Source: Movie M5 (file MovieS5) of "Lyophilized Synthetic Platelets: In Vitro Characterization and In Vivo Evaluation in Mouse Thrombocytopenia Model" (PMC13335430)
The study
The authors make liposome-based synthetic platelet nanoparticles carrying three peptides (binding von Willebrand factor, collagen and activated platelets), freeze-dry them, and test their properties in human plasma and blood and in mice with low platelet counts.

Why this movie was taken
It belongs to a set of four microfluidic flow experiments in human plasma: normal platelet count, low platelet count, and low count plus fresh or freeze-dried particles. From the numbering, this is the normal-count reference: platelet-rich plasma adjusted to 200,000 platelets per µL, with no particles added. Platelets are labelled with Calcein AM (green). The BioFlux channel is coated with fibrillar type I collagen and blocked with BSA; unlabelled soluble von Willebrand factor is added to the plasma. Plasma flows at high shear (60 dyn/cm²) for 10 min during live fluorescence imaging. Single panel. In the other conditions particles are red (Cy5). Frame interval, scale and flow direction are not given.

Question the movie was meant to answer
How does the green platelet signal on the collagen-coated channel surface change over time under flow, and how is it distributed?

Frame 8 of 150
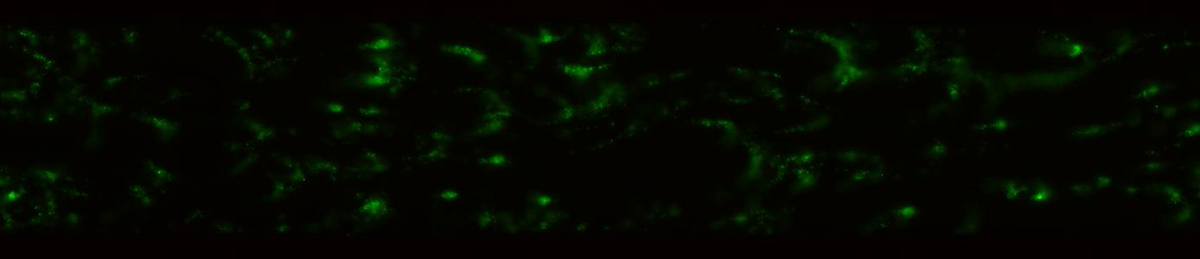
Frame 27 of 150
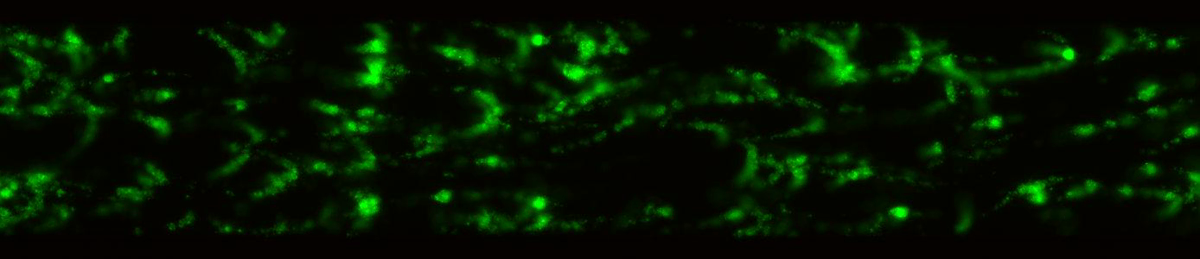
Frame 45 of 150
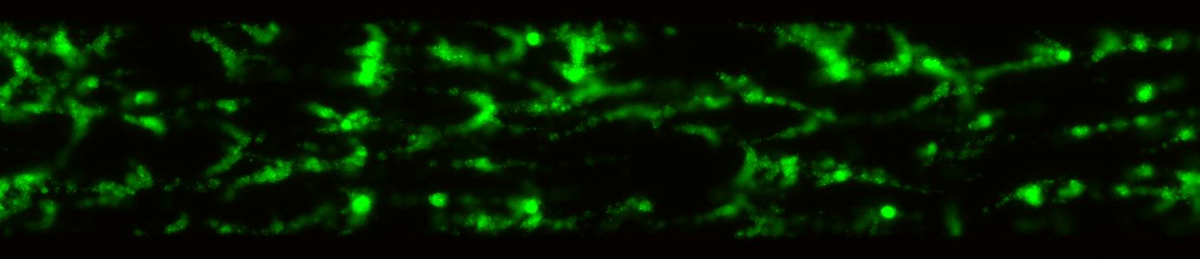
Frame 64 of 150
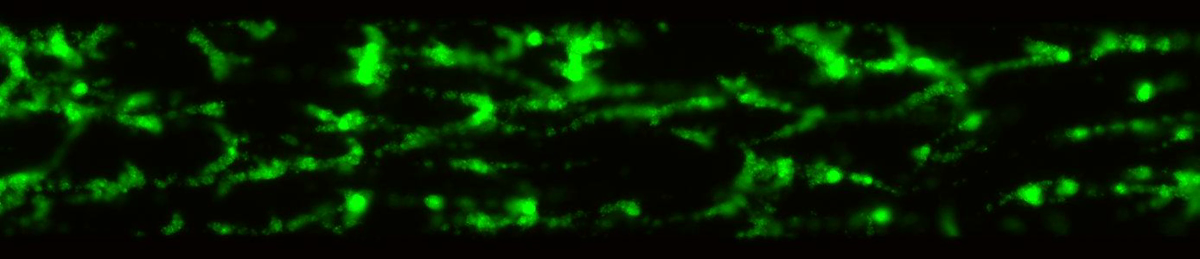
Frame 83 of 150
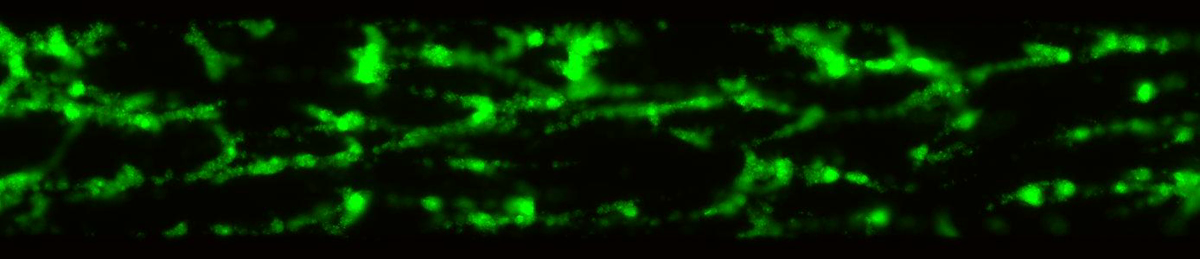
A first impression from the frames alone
Parallel platelet rows appear to zip together into one cord. Seen: around frames 18-30 several separate beaded rows run roughly parallel above and beside the central gap. By about frames 47-83 this area is dominated by one continuous cord with Y- and X-shaped junctions, and the row nearest the gap has joined or disappeared. Inference: platelets may bridge neighbouring collagen or VWF strands and draw them sideways into a bundle, so the network coarsens by lateral merging as well as by accretion. The notes describe growth and lengthwise creep but not this sideways coalescence, which could also help keep the gap clear. Loss of one row while another grows would look similar.

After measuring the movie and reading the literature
Platelet strands draw together and shorten under flow
In one movie of flowing plasma with a normal platelet count, beaded rows of platelets stuck to a collagen-coated wall move sideways toward each other and crowd together along their length, joining only in places; what pulls them (the platelets or the flow) was not tested.

First, what is missing. This is one movie, with no normal-count replicate, inhibitor, flow stop or labelled matrix. It can show motion, not its cause.

The reader proposed that parallel platelet rows beside the central gap zip into one cord, refutable if kymographs showed rows holding position while one faded. They do not hold position: ridges slant and converge during frames 15-35, and at x=620 the gap between the main rows shrinks from 45 to 26 px. Followed bead by bead, 5 of 5 lower-row beads rose 10-17 px while 2 of 2 facing upper-row beads fell 2-6 px. At x=560 both rows rose together and hardly closed. Joining is limited: one clear merger in nine columns (x=760). Two ridges stay separate at x=560 and 620, and the right piece of the gap-edge row moves away from the cord. Later apparent fusion is partly display saturation.

The check I ran for this revision used the whole field, resampling blocks of the channel. Between frames 18 and 35, beads on the same strand came 12% closer (interval 9-15%, 8 of 9 blocks), and neighbours across the channel 5.5% closer (1-9.5%, 9 of 12 blocks). Platelet-free movies showed no significant closing. The low-count movie showed weak crowding along strands (3.4%) and no clear lateral effect. Particle movies gave few usable pairs, and the six along-strand pairs in M8 lengthened.

The same check weakened my earlier evidence. The cord's 16% shortening drops to about 7% when its next segment, which stretches from 37 to 54 px, is included, and late tracks on it are unreliable. Compression beside stretching is what drag on an anchored strand can also produce. All creep in a movie has one direction, left here and right in the particle movies.

So contraction with drag (0.45) and drag alone (0.45) are about equal; growth of beads between beads may contribute to the spacing change. That the strands are collagen or VWF is inferred, and the idea that gathering keeps the gap clear is not supported.

The source paper shows the endpoint of what looks like this field and plots coverage and fluorescence; its text, Methods and legends do not discuss motion. Word-file images could not be opened. Platelets pulling fibrin fibres together is known without flow (PMC5668372), as is flow-driven VWF bundling (PMC4522708). What remains new is the setting: platelet rows converging on a collagen-coated wall during sustained high shear. Stopping flow at frame 30, with and without blebbistatin, would decide between pull and drag.

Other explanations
(1) Passive drag only, probability 0.45: platelets increase the drag on slack strands, which sweep downstream, line up and bunch toward anchors. For: unidirectional, non-rigid, saturating creep; neighbouring segment stretched while the cord compresses; the platelet-free movies would also be still. Against: loss of spacing on both axes while the cord flattens, though bead sliding toward an anchor would also give this. (2) One row fades while another grows, no motion: <0.05 for the main pair (5 of 5 and 2 of 2 beads moved); possible for the faint upper row at x 640-680. (3) Stage drift or refocus, <0.05: opposite y motion in facing rows, smooth sharpness. (4) Bloom/saturation: real for late apparent fusion, not for f18-35. (5) Intensity peaks shift as new platelets fill spaces between beads: could account for part of the 12%; not excluded. (6) Slacker collagen coating in this channel: not excluded, one channel per condition. (7) VWF self-association: VWF unlabelled here; labelled VWF on collagen in M2 shows no convergence. (5)-(7) are possible contributors, not included in the sum.

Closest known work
Nearest: PMC5668372 (passages opened): platelets pull fibrin fibres along and across their axes, bundle them, and fibre-bound platelets merge as fibres approach; reduced by blebbistatin and abciximab. Same: approach and partial merging of platelet-bearing strands. Different: fibrin clot, no flow, cause shown. PMC4522708 (passages opened): VWF strands coalesce into thick fibres under flow; some thin fibres are joined by platelets. Different: endothelial VWF in microvessels. PMC9192180 (passages opened): collagen-adherent clots contract after flow is stopped, less with ADP/TXA2 inhibitors. Different: stopped flow, whole clots. PMC10877441 (passages opened): platelet traction and myosin, no strand merging in the passages read. Left as new: convergence and crowding of platelet rows on a collagen-coated wall while high-shear flow continues, in one movie. Searches 23, 24, 26-28, 34, 35, 37 showed no such report, by titles and abstracts in the open-access set only.

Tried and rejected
First optical-flow run gave no output. Long tracking f18-83 kept 48 of 338 seeds; windows of 17 frames used instead. Fixed-column gap narrowing alone rejected as proof. The -16% cord contour as main evidence was withdrawn: it falls to -6.8% with the next segment, and late tracks are unreliable. Whole-cord zipping rejected (1 clear join in 9 columns). Late lateral pairs dropped (n=5-6; they also closed). My earlier claim that the particle movies lack coarsening was narrowed: rising ridge counts there may just be new platelets landing.

